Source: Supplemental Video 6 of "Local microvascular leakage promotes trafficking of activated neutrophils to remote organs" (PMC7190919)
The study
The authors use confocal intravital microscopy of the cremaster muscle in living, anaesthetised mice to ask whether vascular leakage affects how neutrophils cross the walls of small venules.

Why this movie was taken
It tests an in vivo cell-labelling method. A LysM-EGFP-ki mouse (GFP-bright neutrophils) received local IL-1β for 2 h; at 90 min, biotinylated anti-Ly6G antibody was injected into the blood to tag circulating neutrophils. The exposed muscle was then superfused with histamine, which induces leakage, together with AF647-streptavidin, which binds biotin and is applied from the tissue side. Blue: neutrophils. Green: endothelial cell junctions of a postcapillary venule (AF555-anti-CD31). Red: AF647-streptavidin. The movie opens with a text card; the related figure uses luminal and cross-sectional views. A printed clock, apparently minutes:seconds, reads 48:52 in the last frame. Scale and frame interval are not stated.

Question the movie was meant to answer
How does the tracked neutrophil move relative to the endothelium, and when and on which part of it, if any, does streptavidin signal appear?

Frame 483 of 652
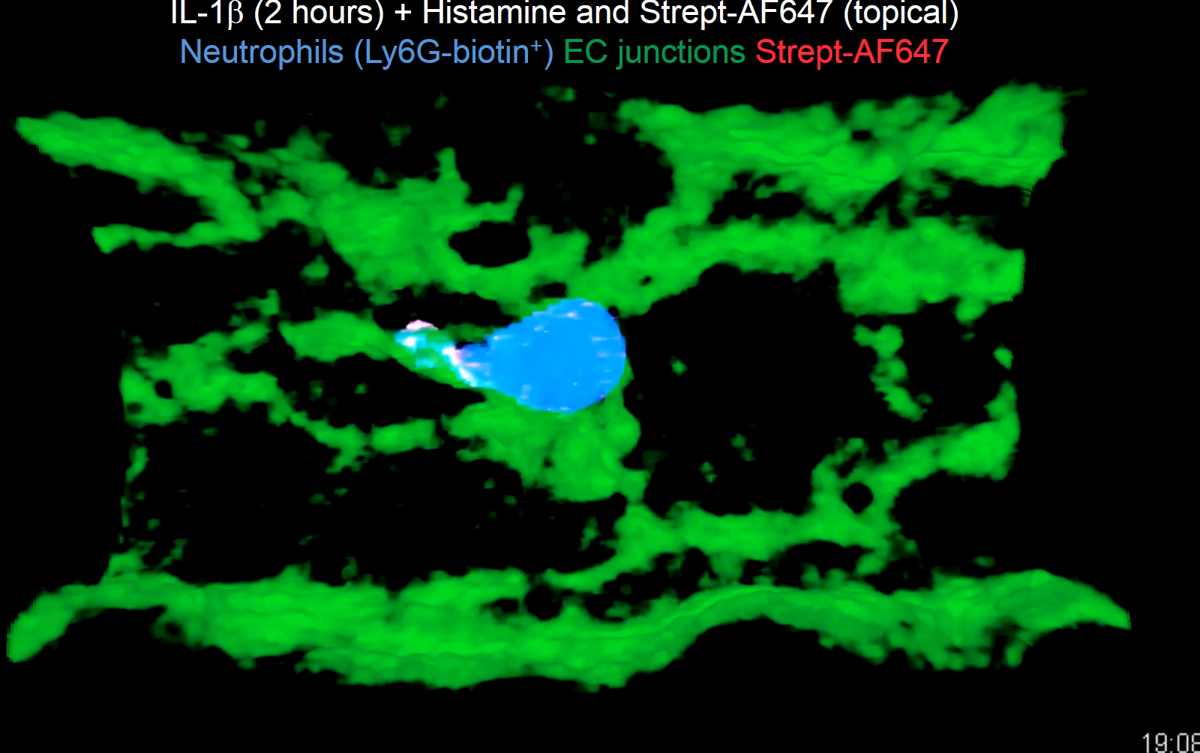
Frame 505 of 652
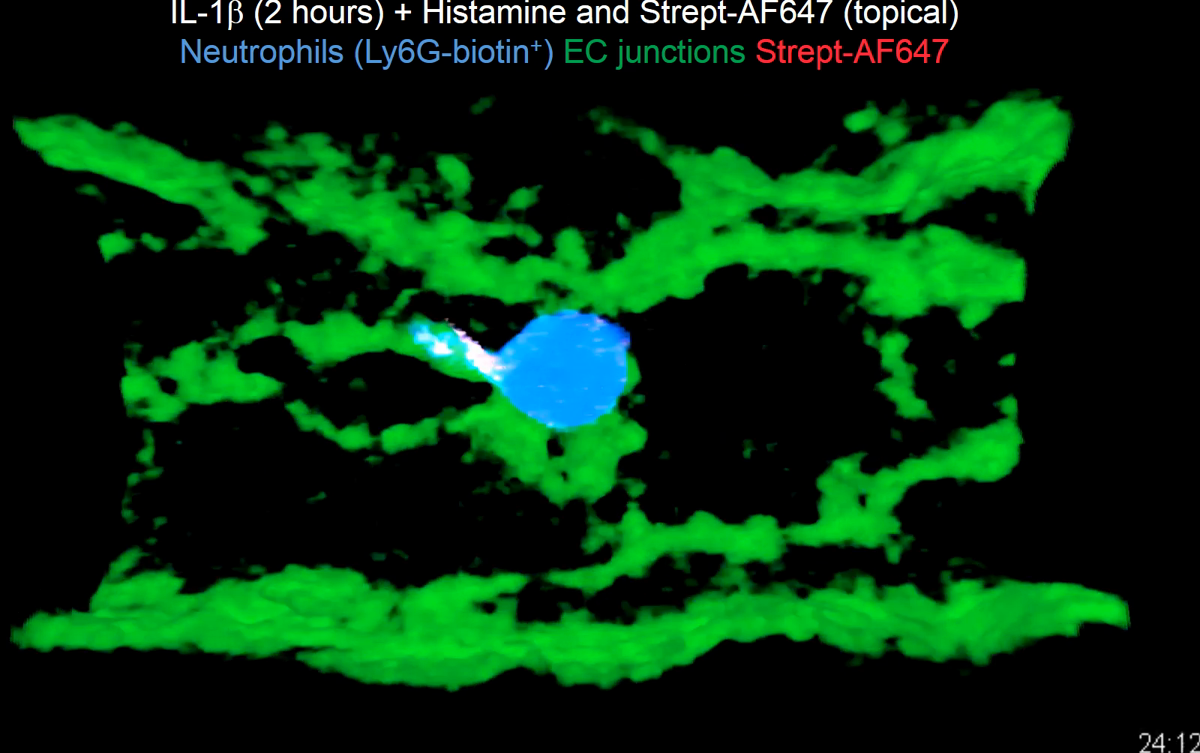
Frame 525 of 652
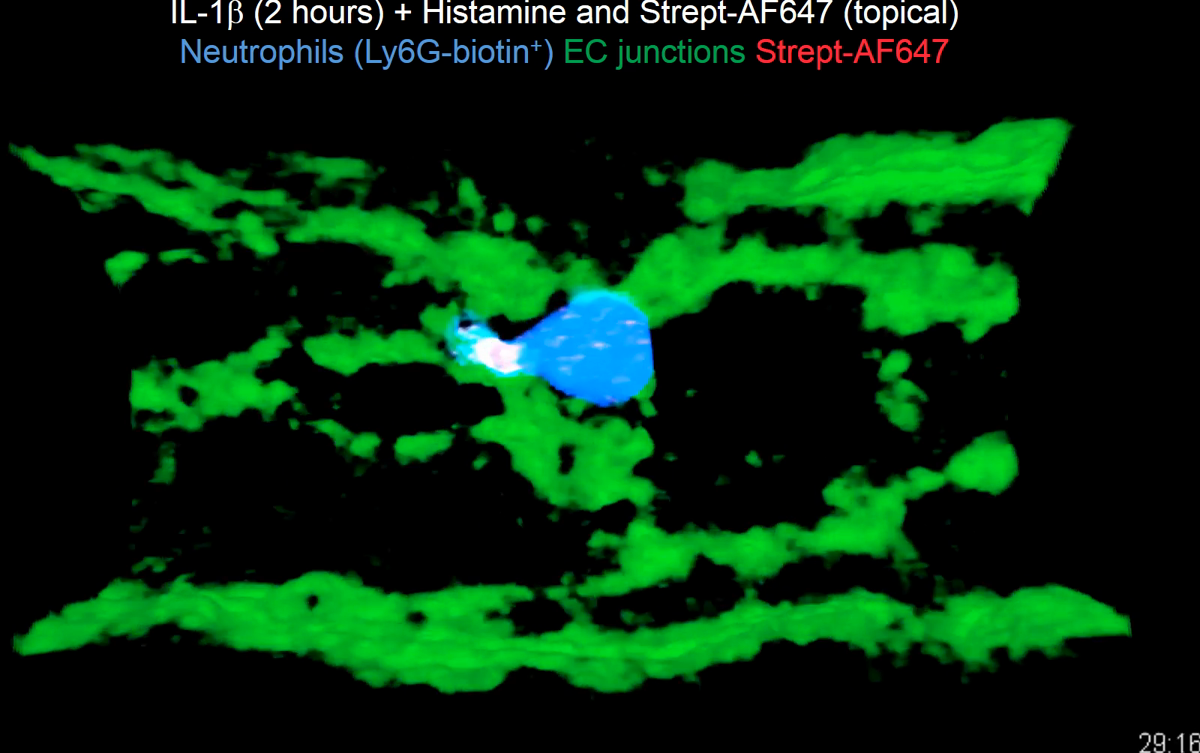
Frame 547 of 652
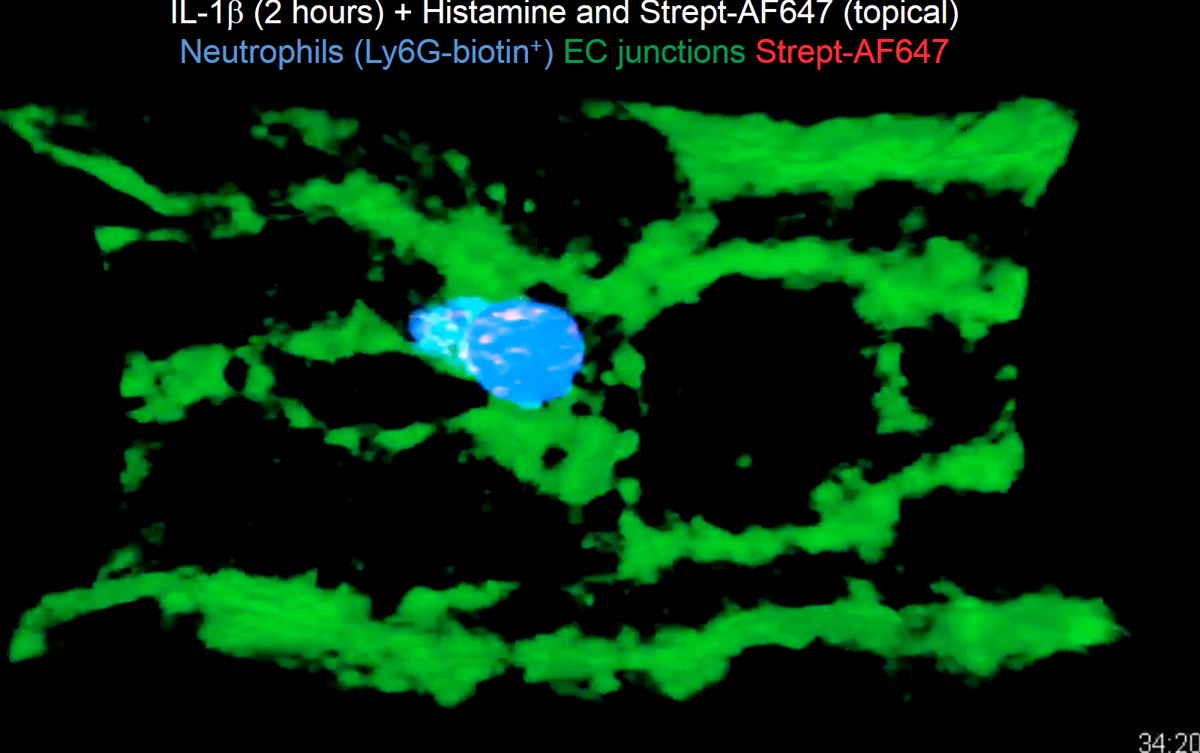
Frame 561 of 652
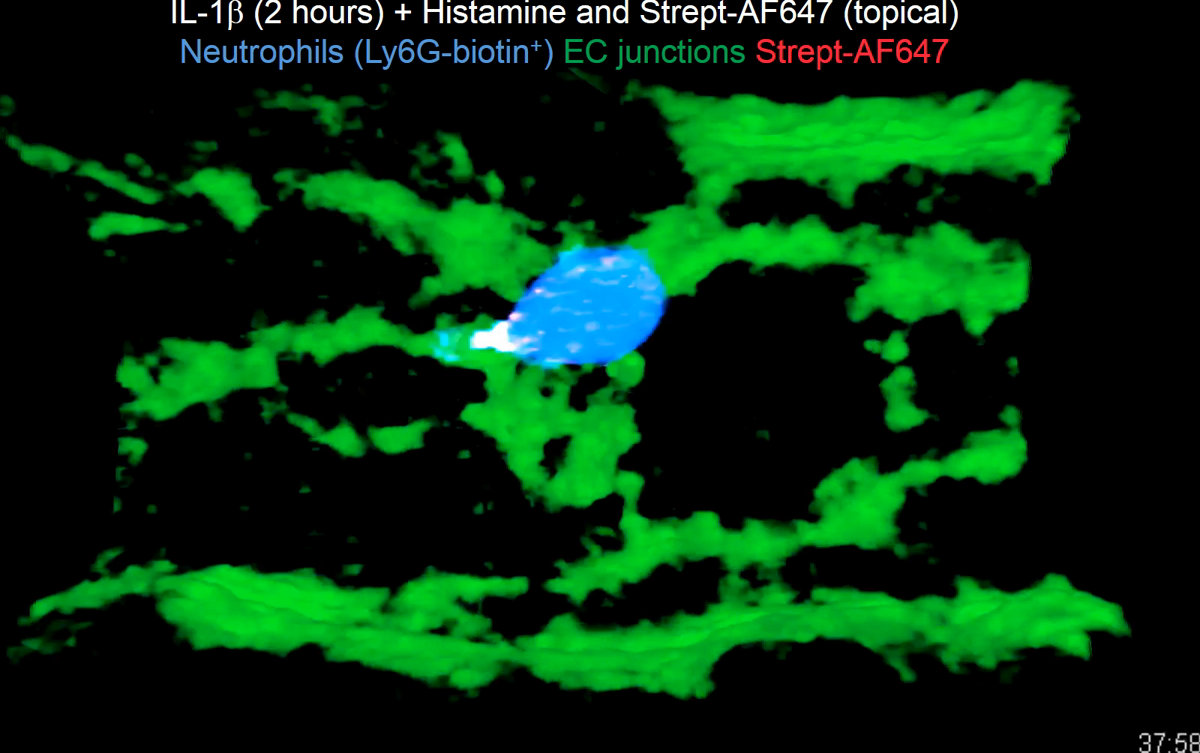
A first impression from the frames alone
The rear stays caught at the junction for nearly half an hour after most of the body is back in the lumen. Seen: by 19:08 only a thin tail remains at the crossing site, yet the tip is still there at 47:22 while the body advances, slips back, stretches to a thread and re-thickens. Withdrawing the body took only minutes. Established: uropod detachment can limit the last step of outward crossing. Inference: reverse TEM may have a separate late step, rear release, controlled by integrin or CD31 adhesion, junctional grip, or streptavidin cross-linking itself. A long tether would also prolong exposure to both compartments.

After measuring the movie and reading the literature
Returning neutrophil's last part leaves the vessel wall slowly
One neutrophil that backed out of a venule wall kept a small part at the crossing site for about half an hour, slipping partly back before it let go, while two reversing cells in companion movies seemed to let go within a few minutes.

A general slow rear release is not shown: the long hold occurs in 1 of 3 reversing neutrophils viewed, and the needed tests (many cells, with and without streptavidin, adhesion blockade) could not be run.

In the one cell the persistence is real. From 19:08 to 47:22 a streptavidin-bright end stays at the crossing site. After registration to the junction label, its tip stays within about 40 pixels until 39:24, less than one body radius, while the body moves over more than 130 pixels. The tip then advances irregularly, and only at 48:52 does CD31 overlap fall to 3%. Stretching to a thread at 44:28 and re-thickening are visible.

Two corrections matter. First, this is not one tail held tight. At 34-37 min the body slides back, the rear broadens, the tip moves back, and streptavidin outside the body falls from over 80% to 14-29% of the label. The cell was wavering across its pore; the long thin tail occupies only about the last ten minutes. Second, the clock runs through frozen pictures: one image covers 19:08-22:45, and others cover 7:49-10:53 and about 16:58-18:25. That the body withdrew in minutes therefore rests on sparse images. Fig 7C's printed times still support a total near half an hour.

The long hold does not repeat. By eye, in Supplemental Videos 3 and 4, filmed without streptavidin, 2 of 2 reversing cells show tails of roughly 3-5 min, with uncertain clocks. Video 3 also protrudes again before returning. These cells partly meet the first reader's refutation test. Streptavidin cross-linking cannot be dismissed with three cells; the authors report unchanged outward crossing time, reversal frequency and interstitial speed with the label, but do not plot reversal duration.

Fig 7C shows the tail at 41 min through a drawn endothelial pore; the passages read do not time it or treat it as a step. Stretched, delayed rears are established for outward crossing, with CD31, integrins and Rho implicated, and wild-type exit attachments of about 12 min (PMC10431918, PMC13694715). What is left as new is the reverse direction, in one cell. I found no report of rear-release timing during reversal in a limited search.

Best reading, for this cell only: a hesitant reversal ending in a familiar stretched-rear stage of about ten minutes (inference, about 60%). What holds the rear, whether integrin, CD31, junctional grip, pore or label, is untested.

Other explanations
1. Continuous adhesive rear tether for the full half hour, as proposed (about 0.15). For: tip within 40 px for 20 min. Against: broad rear, label redistribution and backward tip movement at 34-37 min; 0 of 2 other cells.
2. Streptavidin cross-linking of biotin-Ly6G holds this cell (about 0.1, not excluded). For: the long hold is in the only streptavidin movie viewed and the tip is brightest. Against: Supplemental Fig 8 reports unchanged normal TEM duration (about 7-10 min means), rTEM frequency and interstitial speed. rTEM duration was not plotted; 1 versus 2 cells cannot separate this from cell-to-cell variation.
3. Passive squeezing by the pore or blood drag on a confined part (about 0.1 as sole cause; compatible with the best explanation). No flow or VE-cadherin signal.
4. Rendering, isosurface masking, frozen frames or a second cell (about 0.05 for the whole effect). Frozen frames affect the first ~4 min and the withdrawal time, but 25 later distinct images and Fig 7C agree. The cell was isolated by an isosurface, so faint links such as the thread at 44:28 may be partly masked.

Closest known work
Nearest opened: PMC10431918 (passages): delayed uropod detachment and marked elongation of extravasating neutrophils; CD31 promotes release; cites Hyun 2012 'Uropod elongation is a common final step in leukocyte extravasation', not found in the search and not opened. Same: stretched, trapped rear as last step. Differs: outward, held at the outer wall/basement membrane. Left as new: only the direction (reverse) and that the part left behind is the former front, with a timing from 1 cell.
PMC13694715 (passages opened): WT neutrophils stay attached to the exit site about 12 min, while about 80% of Gpr84-/- perivascular cells need over 30 min; also tethered luminal uropods and tails kept in the sub-EC space; Rho-dependent release. Same: tails and time scale. Differs: knockout, outward crossing.
PMC8284598 (passages opened): rTEM in aged mice; one video shows full retraction within a 4-min window, which speaks against a generally slow release; a later video uses the same label (not viewed). No rear-release timing in passages read.
PMC4504024 (passages opened): rTEM frequency and movie; no rear-release timing in passages read.
Searches 26, 27, 28, 35, 36 and 39 returned no paper on rear release during reverse TEM by title or opening.

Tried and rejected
Pure drift or view change: rejected after chained registration to CD31; residual view tilt remains, so small tip shifts are weak evidence. A tail area from morphological opening was unstable between frames and was replaced by tip position, CD31 overlap and streptavidin outside the body disk. Reading the clock as true image time: rejected. Absolute lengths are not given because the movie has no scale bar. Streptavidin pixel counts were not used as concentration because the rendering saturates.

